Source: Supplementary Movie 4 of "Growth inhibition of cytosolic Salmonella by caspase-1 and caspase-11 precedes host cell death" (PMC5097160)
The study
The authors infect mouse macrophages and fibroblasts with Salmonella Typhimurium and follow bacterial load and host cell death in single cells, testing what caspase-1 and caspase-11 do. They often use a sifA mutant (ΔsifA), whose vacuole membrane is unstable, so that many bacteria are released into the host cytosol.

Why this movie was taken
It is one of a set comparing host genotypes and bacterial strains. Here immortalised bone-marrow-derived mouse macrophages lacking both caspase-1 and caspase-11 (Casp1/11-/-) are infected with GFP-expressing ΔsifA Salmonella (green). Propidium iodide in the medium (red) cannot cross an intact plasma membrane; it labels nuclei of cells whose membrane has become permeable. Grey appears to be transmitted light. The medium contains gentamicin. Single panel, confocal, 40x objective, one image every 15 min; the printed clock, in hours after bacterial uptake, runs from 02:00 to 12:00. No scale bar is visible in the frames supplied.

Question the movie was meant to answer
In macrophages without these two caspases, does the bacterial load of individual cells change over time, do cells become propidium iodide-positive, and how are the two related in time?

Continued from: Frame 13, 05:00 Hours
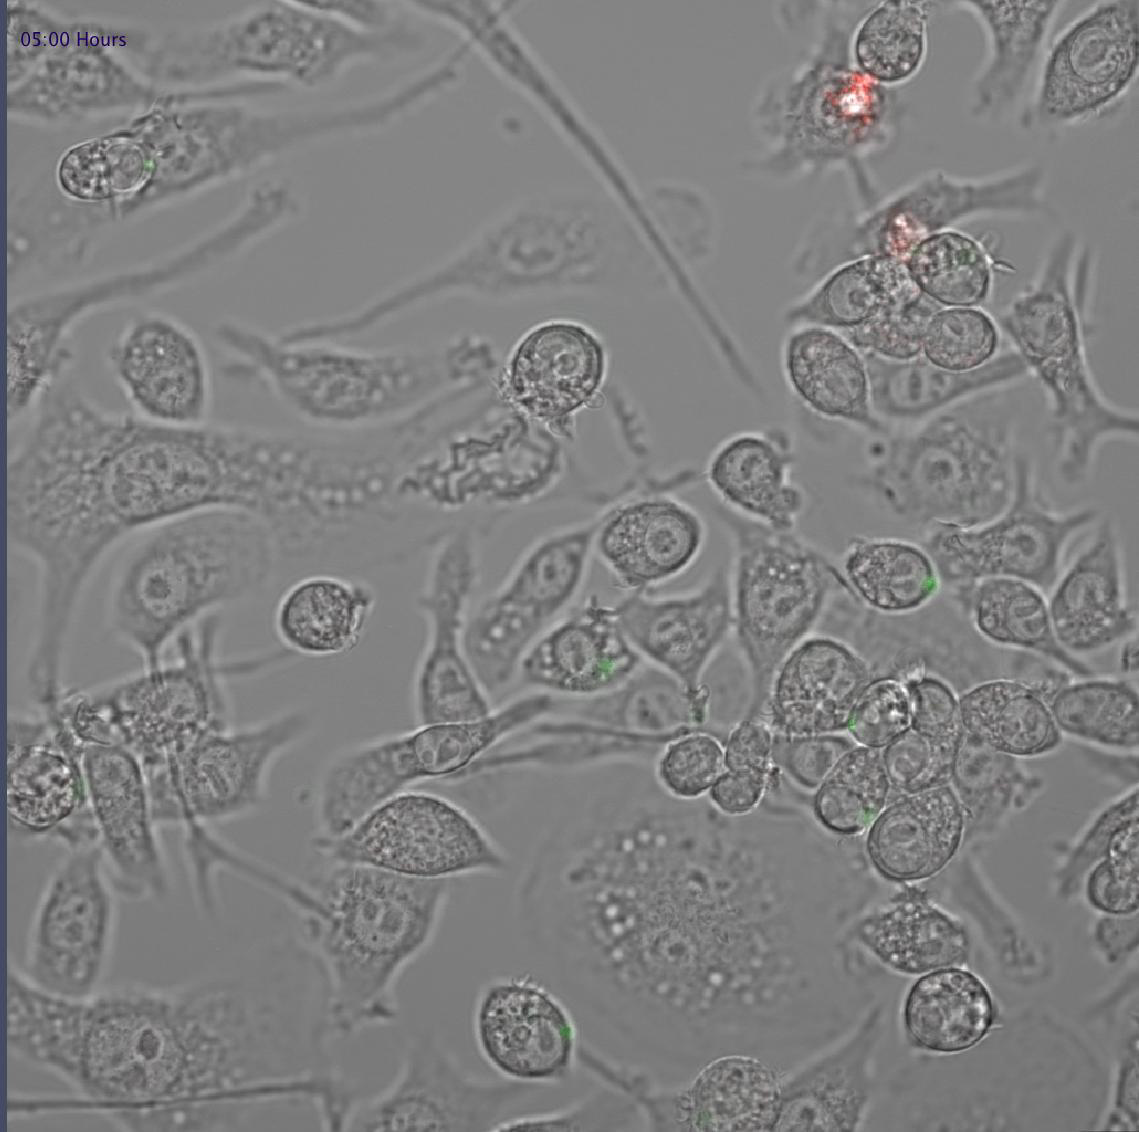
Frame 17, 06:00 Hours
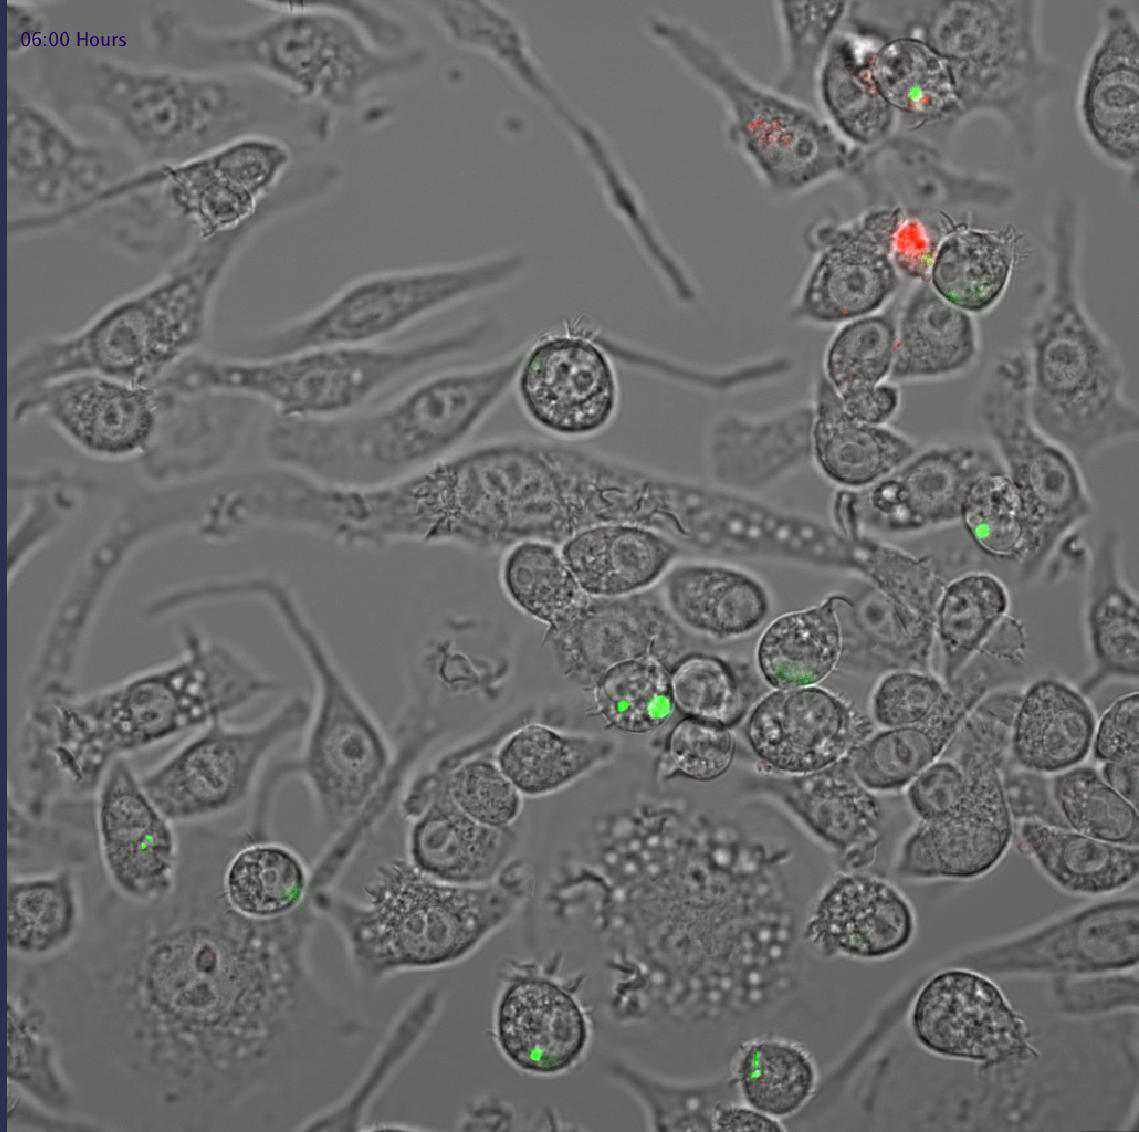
Bacteria are probably beginning to multiply in a few macrophages, and those hosts keep their membranes sealed. The mid-field spread macrophage, now rounded, probably carried only faint GFP at 05:00. It holds two large, bright clumps at 05:30 and again at 06:00, and other hosts also show denser foci. The dimmer view at 05:45 shows focus still contributes, but the clumps exceed earlier ones. No nucleus in these hosts takes up propidium iodide.

Both macrophages that rounded up near the lower edge complete division by 05:30. The uninfected-looking one becomes a sphere without a visible nucleus at 05:15 and then two equal round cells; the GFP-bearing one does the same, and one of its daughters shows several foci at 06:00. Infected cells can therefore still divide and share out bacteria.

The oldest corpse stays compact and bright to 05:45, then at 06:00 appears as a refractile mass almost without propidium iodide, probably lifted out of the focal plane. Propidium iodide specks appear in an elongated macrophage from 05:45 and in a GFP-positive round one beside the corpse, while their nuclei stay clear. This suggests efferocytosis of labelled debris rather than new lysis. The upper cluster's remnant is compact and bright from 05:15, so its dimming at 05:00 was not clearance.

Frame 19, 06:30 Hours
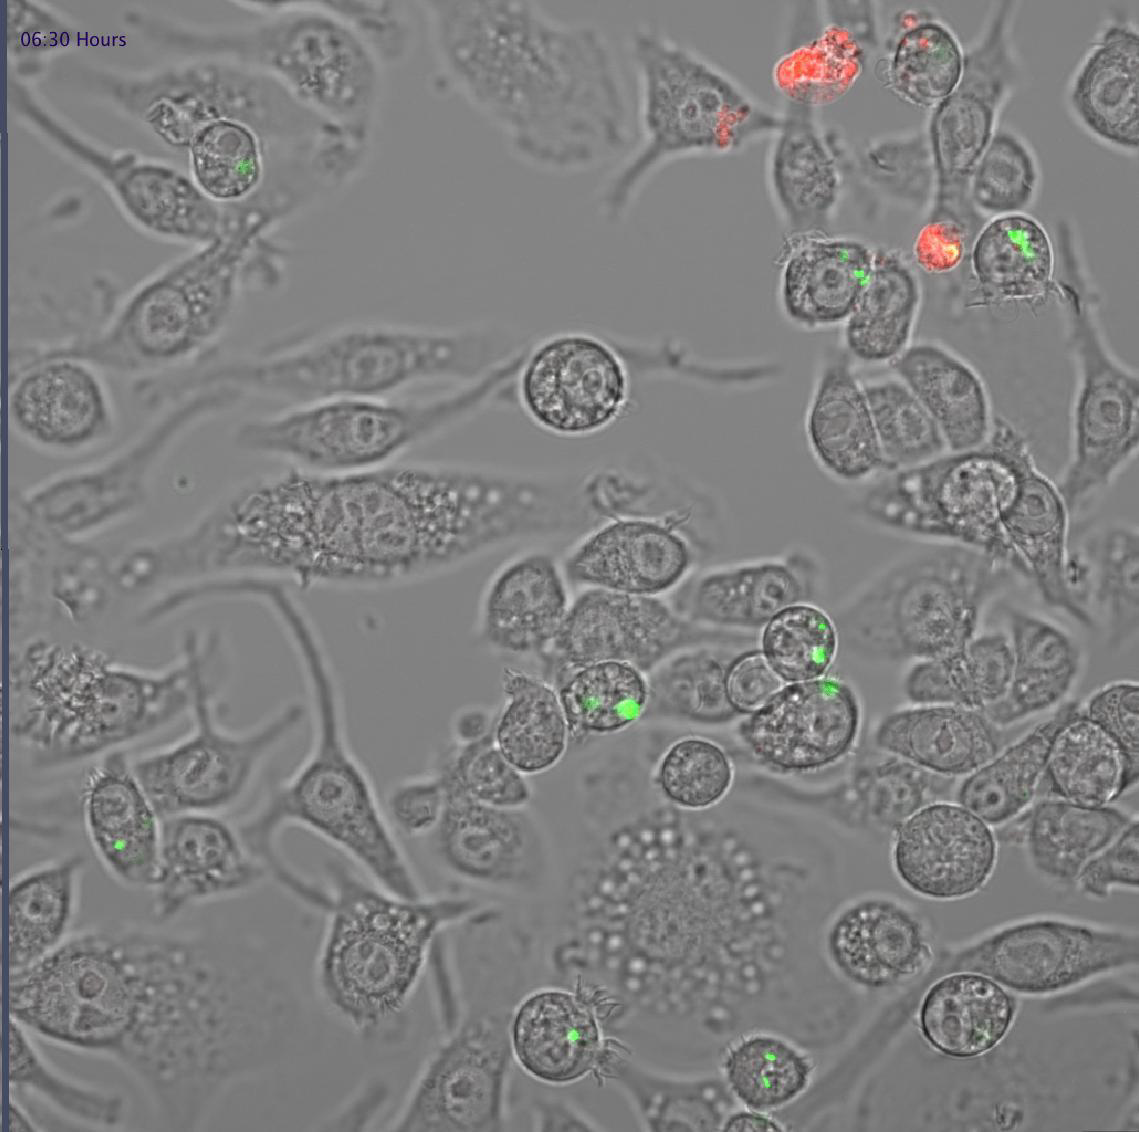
The large propidium iodide-positive body in the uppermost group is most likely the oldest corpse back in the focal plane, not a newly lysed macrophage. At 06:00 a refractile, barely labelled mass lay in the corpse's place, over a cell with a clear nucleus. By 06:15 a large, irregular body labels throughout beside the same round, GFP-positive macrophage the corpse had been touching, while a clear-nucleated cell has moved away from beneath. No intact cell can be followed into label, so this interval shows no lysis and no link between death and load.

Bacterial growth in living hosts gains modest support. The mid-field rounded host keeps its two clumps with its membrane sealed, and its round neighbour now has distinct foci. The round macrophage beside the compact corpse shows a large GFP clump at 06:30, though that single jump could be focus. The corpse retains GFP.

The elongated macrophage keeps its propidium iodide specks and clear nucleus, consistent with efferocytosis. In the round one, specks now lie at the edge, weakening that reading.

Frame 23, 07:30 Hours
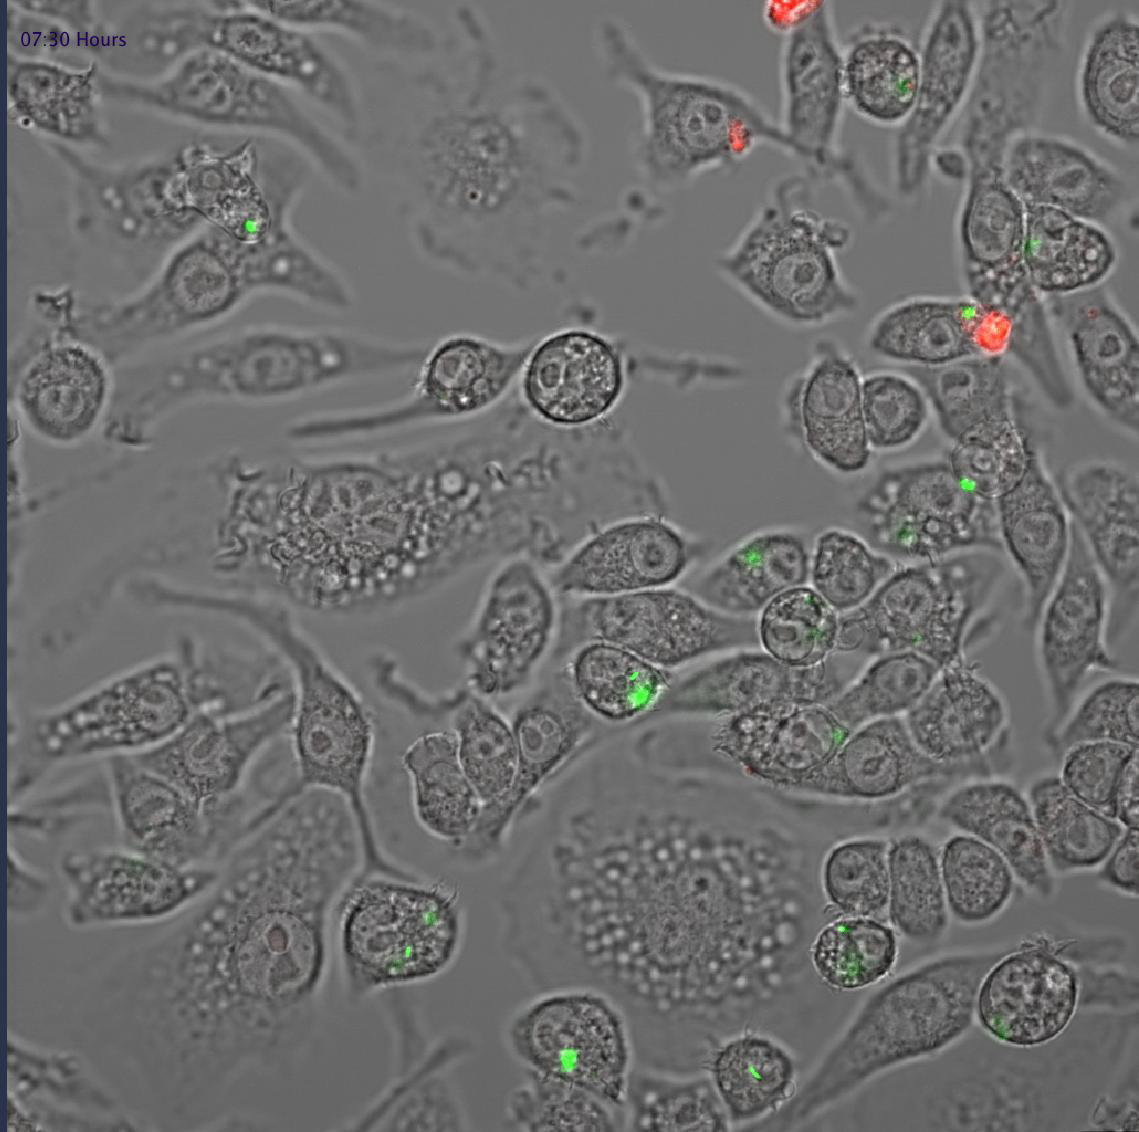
Bacterial load is probably rising in more macrophages while their membranes stay sealed: no new nucleus takes up propidium iodide in this hour. The mid-field host keeps its bright clumps, and its round neighbour repeatedly shows several foci. Near the lower edge, a round, vacuolated macrophage goes from no visible GFP at 06:30 to one focus at 07:00 and several by 07:30. It had shown faint GFP at 06:00, so it was probably infected already; replication would explain the change, although shifting focus still contributes. The large clump at 06:30 in the round host beside the compact corpse does not persist, so that jump was probably focus rather than growth.

The large, round uninfected-looking macrophage was in mitosis: it elongates at 06:45 and splits by 07:00 into blebbing daughters that then smooth, so cells here still proliferate.

The compact corpse, still carrying GFP, spreads irregularly over a vacuolated macrophage at 07:00, then reappears compact between neighbours. They are handling it without visible complete engulfment. The oldest corpse moves to the field's edge. The elongated macrophage retains its specks beside a clear nucleus, strengthening efferocytosis, whereas the round one's specks are gone.

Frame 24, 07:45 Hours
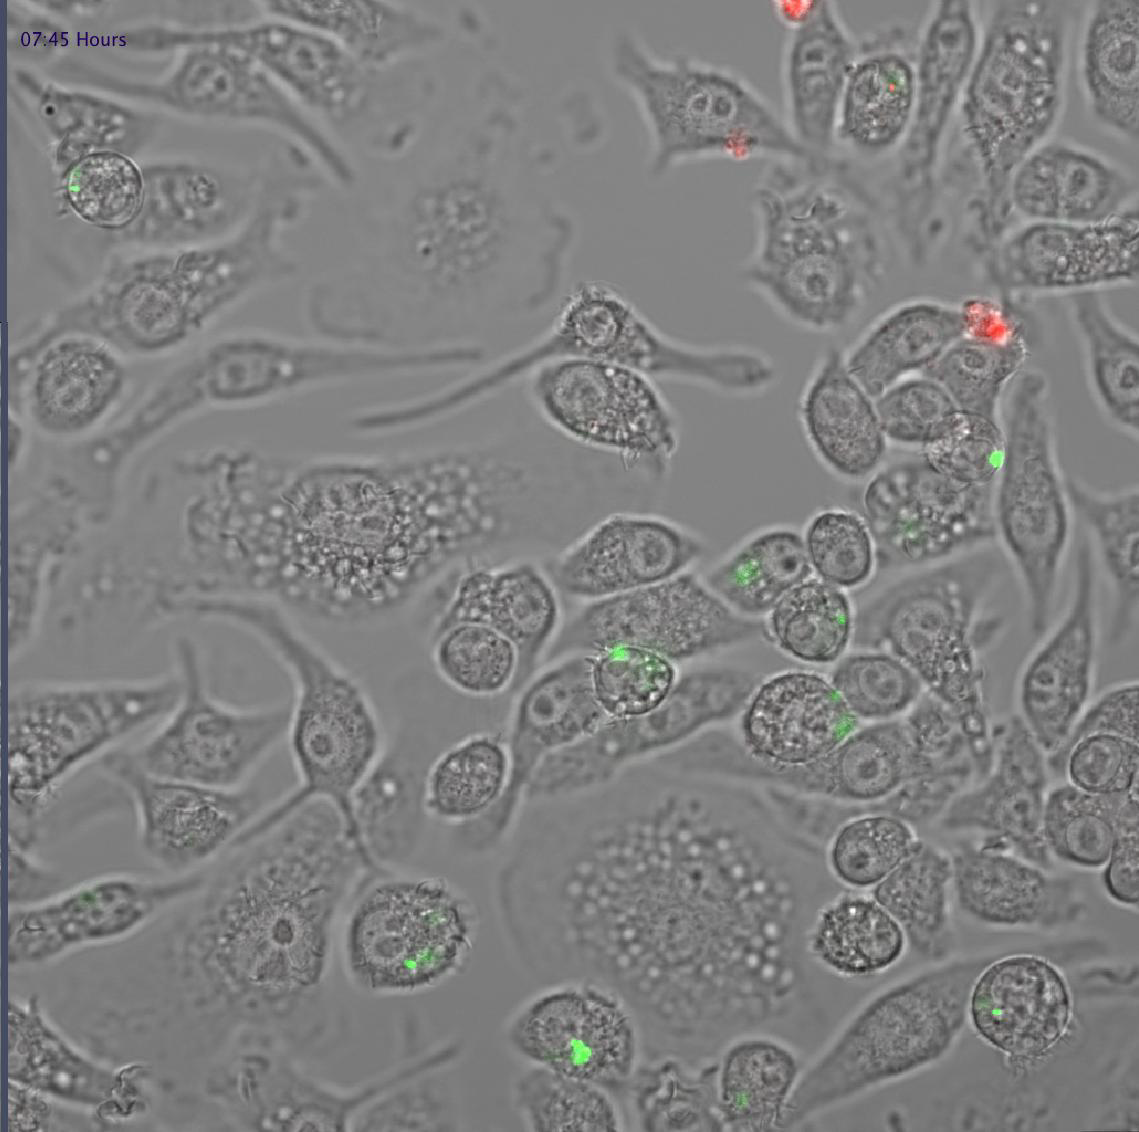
Infected macrophages keep their membranes sealed, and no new nucleus takes up propidium iodide. This interval adds little evidence for bacterial growth. The mid-field host's dominant clump gives way to a smaller focus at its upper edge plus weak spots. Bacteria have probably moved, or the host has turned within the thin optical plane; killing cannot be inferred. The round host beneath the small group of cells loses its visible foci, whereas the host near the lower edge keeps its dense clump.

The macrophages continue to remodel without dying. In the central cluster, a ruffled, GFP-positive cell has probably rounded into the vacuolated cell now showing two foci, while an uninfected-looking round cell spreads and ruffles.

The compact corpse loosens into an irregular, two-part patch over neighbouring cells, consistent with continued handling or fragmentation; engulfment is still unshown. The elongated macrophage's propidium iodide specks dim beside its clear nucleus, compatible with debris being degraded, but focus could also explain it.

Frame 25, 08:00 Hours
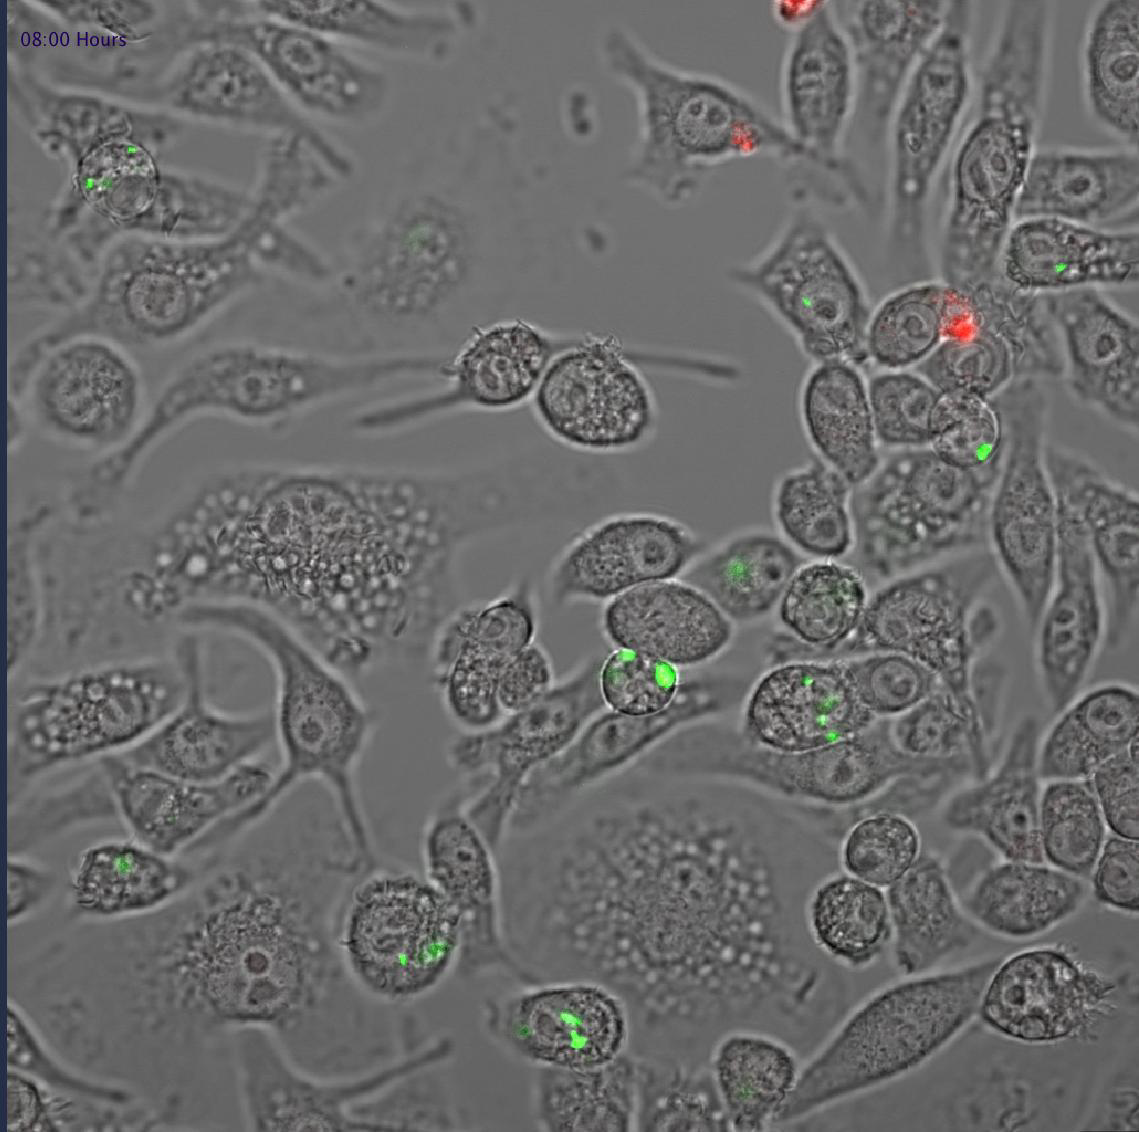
Infected macrophages are probably carrying growing bacterial loads behind intact membranes: several hosts show more GFP, yet no new nucleus takes up propidium iodide. The mid-field rounded host again shows two bright clumps, so its smaller signal at 07:45 was bacteria out of plane, not killing. Its vacuolated neighbour in the central cluster now has about four foci instead of two, and the host near the lower edge shows its dense clump as two or more. Growth would explain this, but one interval cannot exclude bacteria separating or moving into focus. Another lower macrophage ruffles as its small foci vanish, probably for the same reason.

GFP foci also appear in two macrophages near the corpse. Spread or fresh uptake is possible, but previously unfocused bacteria are equally likely.

The corpse moves between two neighbours whose nuclei stay clear, still without demonstrable engulfment. The elongated macrophage's propidium iodide specks stay beside its clear nucleus with no further loss, so the dimming at 07:45 is weak evidence of degradation.

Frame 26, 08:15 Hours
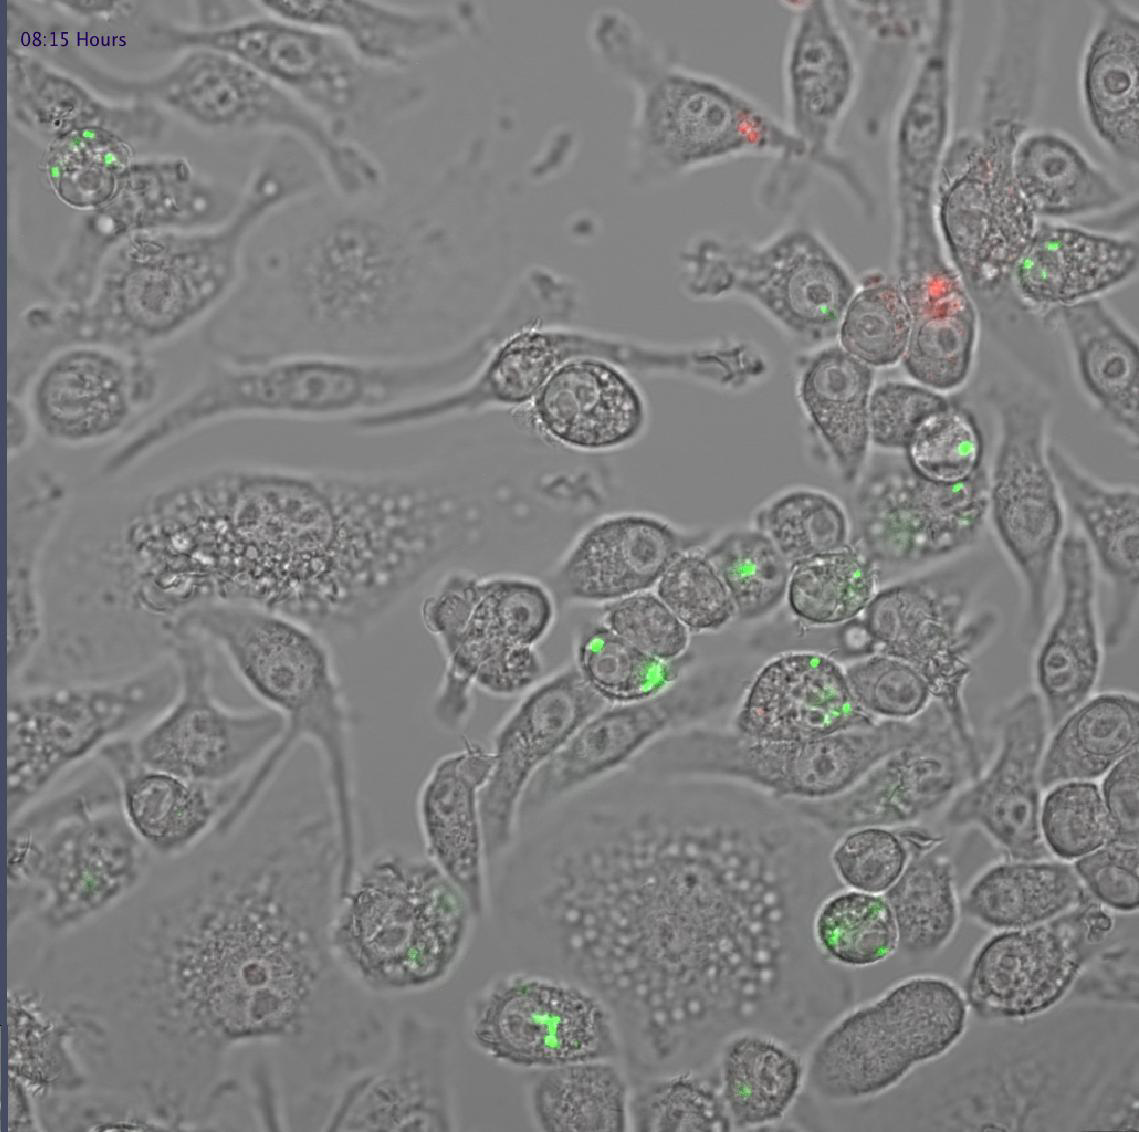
The corpse's debris is now probably being shared out between its two neighbours. The compact propidium iodide body loosens and dims over one macrophage, while small specks appear inside the outline of the other, and both nuclei stay clear. This is the best support so far for piecemeal efferocytosis, though debris lying above or below the cells could look similar.

Infected macrophages still exclude propidium iodide from their nuclei. The mid-field host keeps two GFP clumps as it flattens and reveals a clear nucleus, so a persistent load is not visibly harming its membrane. The round host near the lower edge, which had foci at 07:30 and none visible at 07:45 or 08:00, shows several again, and other hosts also show more. Its bacteria were therefore out of plane rather than killed, and so many reappearing in 15 minutes suggests focus more than replication, so growth gains little support here.

Proliferation continues: the large granular cell touching the mid-field host is replaced by two smaller cells, almost certainly daughters. Near the lower edge, a spindle-shaped cell shortens into a waisted body without a visible nucleus, probably in mitosis.

